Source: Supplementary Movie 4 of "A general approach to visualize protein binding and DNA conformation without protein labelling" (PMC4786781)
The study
The authors image single 20-kb DNA molecules in a flow cell, without cells. Each DNA is tethered by one end to a coverslip and stretched by buffer flow. It carries sparse Cy3 dyes (about one per kilobase), which become brighter when unlabelled protein binds nearby (protein-induced fluorescence enhancement). Integrated brightness therefore reports bound protein, and the length of the streak reports DNA extension.

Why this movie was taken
To follow removal of HBsu, a Bacillus subtilis nucleoid-associated protein, from DNA. The DNAs had been exposed to 1.6 µM HBsu; flow was then briefly stopped to change solution, and they were washed with binding buffer containing no protein. TIRF imaging, one greyscale Cy3 channel, single panel, a quarter of the camera field. Yellow boxes mark the DNAs that were analysed; sheared, shorter DNAs appear as spots. The printed clock runs from -5.0 to 95.0 s, about 0.5 s per frame; the authors set time zero at the start of protein dissociation. Playback is 2x. Scale bar 5 µm.

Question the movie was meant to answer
How do the brightness and length of individual DNAs behave over time when HBsu is washed away?

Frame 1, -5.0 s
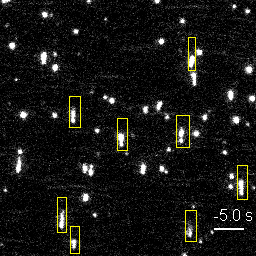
Each streak is a single 20-kb DNA, anchored to the coverslip by one end and drawn out by buffer flow against its own tendency to coil. Its sparse Cy3 dyes brighten when protein sits close by, so the DNA reports its unlabelled HBsu load through integrated brightness and its conformation through length. HBsu belongs to the HU family; in other work, these small dimers bind DNA with little sequence specificity and bend it, compacting it at low coverage, while dense coverage can straighten and stiffen it. Washing away free protein removes the supply for rebinding, so the experiment asks how fast HBsu leaves and whether the DNA's shape changes in step.

Here, before time zero, the DNAs are probably still loaded with HBsu. Most boxed molecules are bright streaks roughly 2–3 µm long, well short of the nearly 7 µm contour length of naked 20-kb DNA, and they fill only the lower part of their boxes, which suggests tethering there and room to extend upward. Their common alignment implies some stretching force, but HBsu compaction and weak flow could both explain the shortness. The boxed molecules differ in brightness, perhaps through dye number; without a protein-free reference, one frame cannot measure enhancement.

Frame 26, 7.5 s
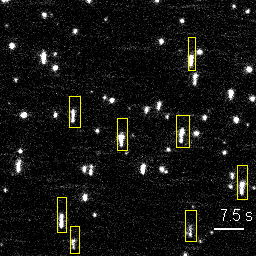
The DNAs have begun to lose HBsu, and the first response is to shorten. Up to about 0.5 s their free ends reach slightly further, from a mean of about 2.6 to 2.8 µm, perhaps as flow recovers after the stop. All the boxed molecules then retract together, to about 2.45 µm by 7.5 s, while their tethered ends and nearby fixed spots stay in place.

Integrated brightness is flat until about 2 s, then falls by roughly 13%, and display saturation probably hides some of the loss. The delay fits the time needed to clear free protein. Bleaching alone would dim DNA without shortening it, and its steadiness before 2 s suggests bleaching is slow here.

Shortening during protein loss is expected if HBsu started at dense coverage. In other work, crowded HU can stiffen DNA, while sparse HU makes it more flexible and shorter (PMC8446073, PMC3783175). Probably, the first dimers to leave give those that remain room to bend the chain. A falling flow could also shorten DNA, but would not by itself remove integrated brightness.

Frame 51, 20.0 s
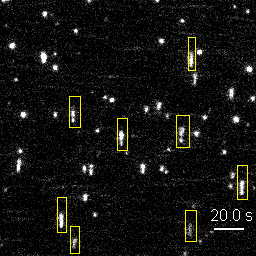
The DNAs reach their most compact state and then begin to open, while HBsu loss continues throughout. All eight boxed molecules keep shortening to a mean of about 2.3 µm at 9–13 s, then their free ends turn round and advance to about 2.6 µm by 20 s, close to the starting length. Integrated brightness only falls, to roughly 70% of its starting value, and to about 60–65% in the lower-right DNA, which is least affected by display saturation.

The same length therefore occurs first on a brighter and later on a dimmer molecule, so extension does not map to a single protein load. Probably, dense HBsu first thins into sparse, strongly bending dimers, and further loss then removes the bends. In the companion association movie, these same DNAs pass through the states in the reverse order: they shorten within about a second as HBsu arrives, then lengthen again as brightness rises further. A flow change cannot easily explain both sequences.

The right-central DNA has a dim gap near its tether that was already present at the start, so it probably reflects sparse dye placement. Bleaching may add to the dimming, but cannot produce the reversal.

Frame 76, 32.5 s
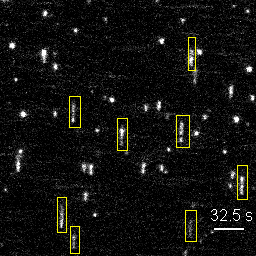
The DNAs are now clearly opening out as they lose HBsu, continuing the re-extension that began after the most compact state at 9–13 s. Tethered ends stay in place while the free ends advance by roughly 0.3–1 µm, taking the mean length from about 2.6 to 3.4 µm, past the starting value. The larger lower-left DNA goes from about 2.6 to 3.6 µm as its solid bright streak becomes thinner and grainier. Probably, departing dimers now release bends without freeing others to bend, so flow draws out more chain. There is no abrupt unfolding step.

Integrated brightness falls only modestly here, from roughly 70% to 60% of its starting value, so a small further protein loss accompanies a large change in shape. Spreading the same dyes over more length also makes the streaks look paler than this. Many compact spots remain bright, arguing against a general loss of illumination.

The right-central DNA keeps its gap and tether-side bright patch while its distal part lengthens, so extension is not simply widening that gap. The DNAs remain well short of contour length, consistent with residual HBsu, incomplete stretching by flow, or both.

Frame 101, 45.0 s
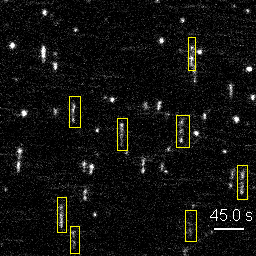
The DNAs are still opening as they shed HBsu, reaching a mean of about 4 µm, but by unequal amounts. The rightmost, right-central and lower-right molecules advance their free ends most, by about 0.8 µm; the rightmost goes from about 3.5 to 4.3 µm. The smaller lower-left DNA gains about 0.7 µm, the uppermost and central ones about 0.5–0.6 µm, and the upper-left and larger lower-left ones about 0.4–0.5 µm. Chance differences in residual HBsu are a likely cause, though each molecule's flow near the surface may differ too.

Several shorter, unboxed DNAs also stretch and resolve into separate bright patches, so opening is not special to the analysed molecules.

The central and rightmost DNAs are brightest toward their free ends. Drag-generated tension is greatest at the tether and falls toward the free end, so the distal segment probably remains more coiled and its dyes more crowded, without needing extra protein there.

Integrated brightness falls slowly, to about 54% of its starting value. Much of the paling is therefore dye spreading over a longer chain, with HBsu loss and bleaching sharing the rest.

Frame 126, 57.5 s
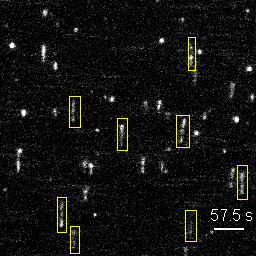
Most DNAs now lengthen more slowly, so the fast phase of decompaction is ending. The rightmost molecule stays near 4.3 µm, and the central and upper-left ones gain only about 0.1–0.15 µm. The larger lower-left and uppermost DNAs still gain roughly 0.4–0.5 µm. Integrated brightness falls only a few percent.

The right-central DNA changes abruptly. At about 50–51 s its free end pulls back by roughly 0.5 µm within 1–2 s, its distal segment swings sideways by about 0.25 µm, and the whole molecule brightens by nearly a fifth. It stays tilted and brighter through 57.5 s, with less sideways wandering. HBsu rebinding is unlikely without free protein and would not tilt a tethered chain. More probably, the distal segment stuck to the coverslip, which holds it out of line with flow and deeper in the evanescent field.

At about 60% of contour length or slightly more, the longer boxed DNAs are probably near the balance between flow drag and the chain's entropic recoil. Residual HBsu bends could also hold them there, and length alone cannot separate the two. The free ends of the central and rightmost DNAs remain the brighter parts on average, as expected of a low-tension, crowded segment.

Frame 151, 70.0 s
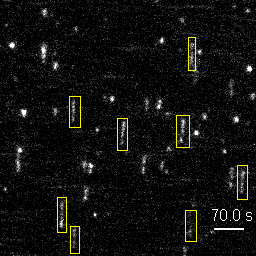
The DNAs are still creeping outward, much more slowly than before. The upper-left, central, rightmost and uppermost molecules gain about 0.3 µm and the others less, and none clearly retreats, so the shared direction suggests a real trend rather than thermal motion alone. The longer ones now reach about 4.3–4.7 µm. Integrated brightness falls by only about 4%, which fits a slow tail of HBsu leaving or dyes bleaching. A slight rise in flow could also lengthen the DNAs without any protein loss.

The central DNA's crowded distal segment broadens as its free end advances but remains brighter than the tether side, fitting lower tension there. The right-central DNA keeps the tilt and extra brightness it gained near 51 s, which supports lasting contact with the surface. It also still keeps its bright tether-side patch, which could reflect uneven dye placement or retained protein.

Two compact spots at upper left fade by about 15%. Sheared DNAs can also lose HBsu, so such spots are not a clean bleaching control.

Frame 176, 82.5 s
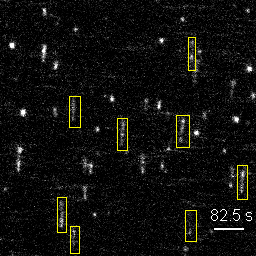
The DNAs are now close to an extension plateau, so any HBsu still leaving opens them little. Tethers hold, and most free ends gain no more than about 0.1–0.2 µm, within or near their usual jitter; most boxed molecules are about 4.3–5 µm long.

The uppermost DNA keeps one brighter site about 1.5 µm from its tether while dimmer parts fluctuate around it. Such a fixed site fits clustered dyes, or a point of surface contact, better than thermal crowding.

Slow fading continues, with integrated brightness falling by about a tenth. The upper-left DNA becomes slightly paler without clear lengthening. The compact spot beside the uppermost DNA loses about a quarter to a third of its brightness near 75 s, in one step, as a single dye bleaching or switching dark would do.

The right-central DNA's tether-side patch dims by about a fifth from about 72 s onward, somewhat more than the rest of that molecule. Fixed dye spacing alone cannot explain this; a dye bleaching or local protein leaving would be needed. Constant length cannot show that the DNA is protein-free, because a few remaining dimers might bend it too little to detect.

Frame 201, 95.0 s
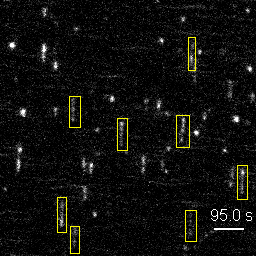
The DNAs remain on their extension plateau to the end of the wash, with little further visible HBsu loss. Most boxed molecules stay at about 4.3–5 µm, the smaller lower-left one at slightly under 4 µm, and the central and rightmost DNAs remain brightest toward their free ends, where tension is lowest.

The right-central DNA's tether-side patch flickers but stays dimmer than it was before 72 s, so that loss lasts; it is too local to show whether a dye or protein was lost. The same molecule also stays tilted, as a surface-attached segment would. The spot beside the uppermost DNA brightens slightly in the last few seconds but does not regain its level before 75 s.

Across the movie, brightness and length do not run in parallel. Integrated brightness falls to about 45% of its starting value, more than half of that loss before 20 s. Over the same early period the DNAs first shorten, are most compact at 9–13 s, and only then open, mostly by about 45 s. This fits gradual release of many HBsu dimers from dense coverage through a sparse, bending state. A small retained fraction remains possible, because bleaching and flow differences prevent a measure of complete removal.

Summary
HBsu dimers bind along each tethered 20-kb DNA, brighten nearby Cy3 dyes, and change how far flow can extend the chain. Washing removes free HBsu, so dimers that leave are carried off instead of being replaced. Brightness stays flat until about 2 s after time zero, then falls steadily, to about 70% of its starting value at 20 s, 54% at 45 s and 45% at 95 s. Length does something different. All eight boxed DNAs first retract, from a mean of about 2.8 µm at 0.5 s to 2.3 µm at 9–13 s, with their tethers fixed. They regain the starting length by about 20 s, open to about 4 µm by 45 s, creep on more slowly until about 70 s, and then stay near 4.3–5 µm, apart from one shorter molecule. This fits HBsu thinning from dense coverage, in which HU-family proteins can stiffen DNA, to a sparse state whose dimers bend it, and finally towards bare DNA. The plateau lies below the nearly 7 µm contour length, probably because flow drag balances entropic recoil.

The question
When HBsu is washed away, individual DNAs dim continuously, but their length falls before it rises. Frames near 0.5, 12, 20 and 45 s show the start, the most compact state, the recovery and the opened state; 70 and 95 s show the plateau. The movie answers the order and timing clearly, the amount of protein less so. Early saturation hides some lost brightness. Bleaching is probably slow, because the signal is flat before 2 s and late fading is only about 0.5% per second against about 2% per second early on, but it cannot be excluded from the late loss. The companion association movie shows the same molecules without protein, at mostly about 3.5–3.8 µm, but its frame interval and perhaps its flow differ, so it is not an exact baseline.

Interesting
1. The same length occurs at two brightness levels: about 2.6 µm at roughly 5 s, when brightness is above 90%, and again at 20 s, when it is 70%. The association movie runs through these states in reverse, shortening within about a second and then partly re-lengthening as brightness rises. Confidence in the shortening is high, and moderate that it reflects two binding modes, because a brief dip in flow could contribute. Washing at different starting HBsu concentrations under monitored flow would test it: a low starting dose should only lengthen.

2. The right-central DNA abruptly pulled back by about 0.5 µm near 51 s, tilted and brightened by nearly a fifth, and stayed that way. Its distal segment probably stuck to the coverslip. Confidence in the event is high, moderate in the cause. Such a molecule should be left out of late length and brightness averages; stopping flow would show whether the segment recoils.

3. The final DNAs are longer than the same molecules were before protein in the association movie, by roughly 0.5–1 µm. Residual HBsu bends are therefore not needed to explain the plateau, and the wash flow was probably stronger. Confidence is moderate. Measuring protein-free DNA at the wash flow rate would settle it. Some compact unboxed spots also open into streaks, such as the one above the larger lower-left boxed DNA, so they are probably compacted DNA rather than very short fragments.

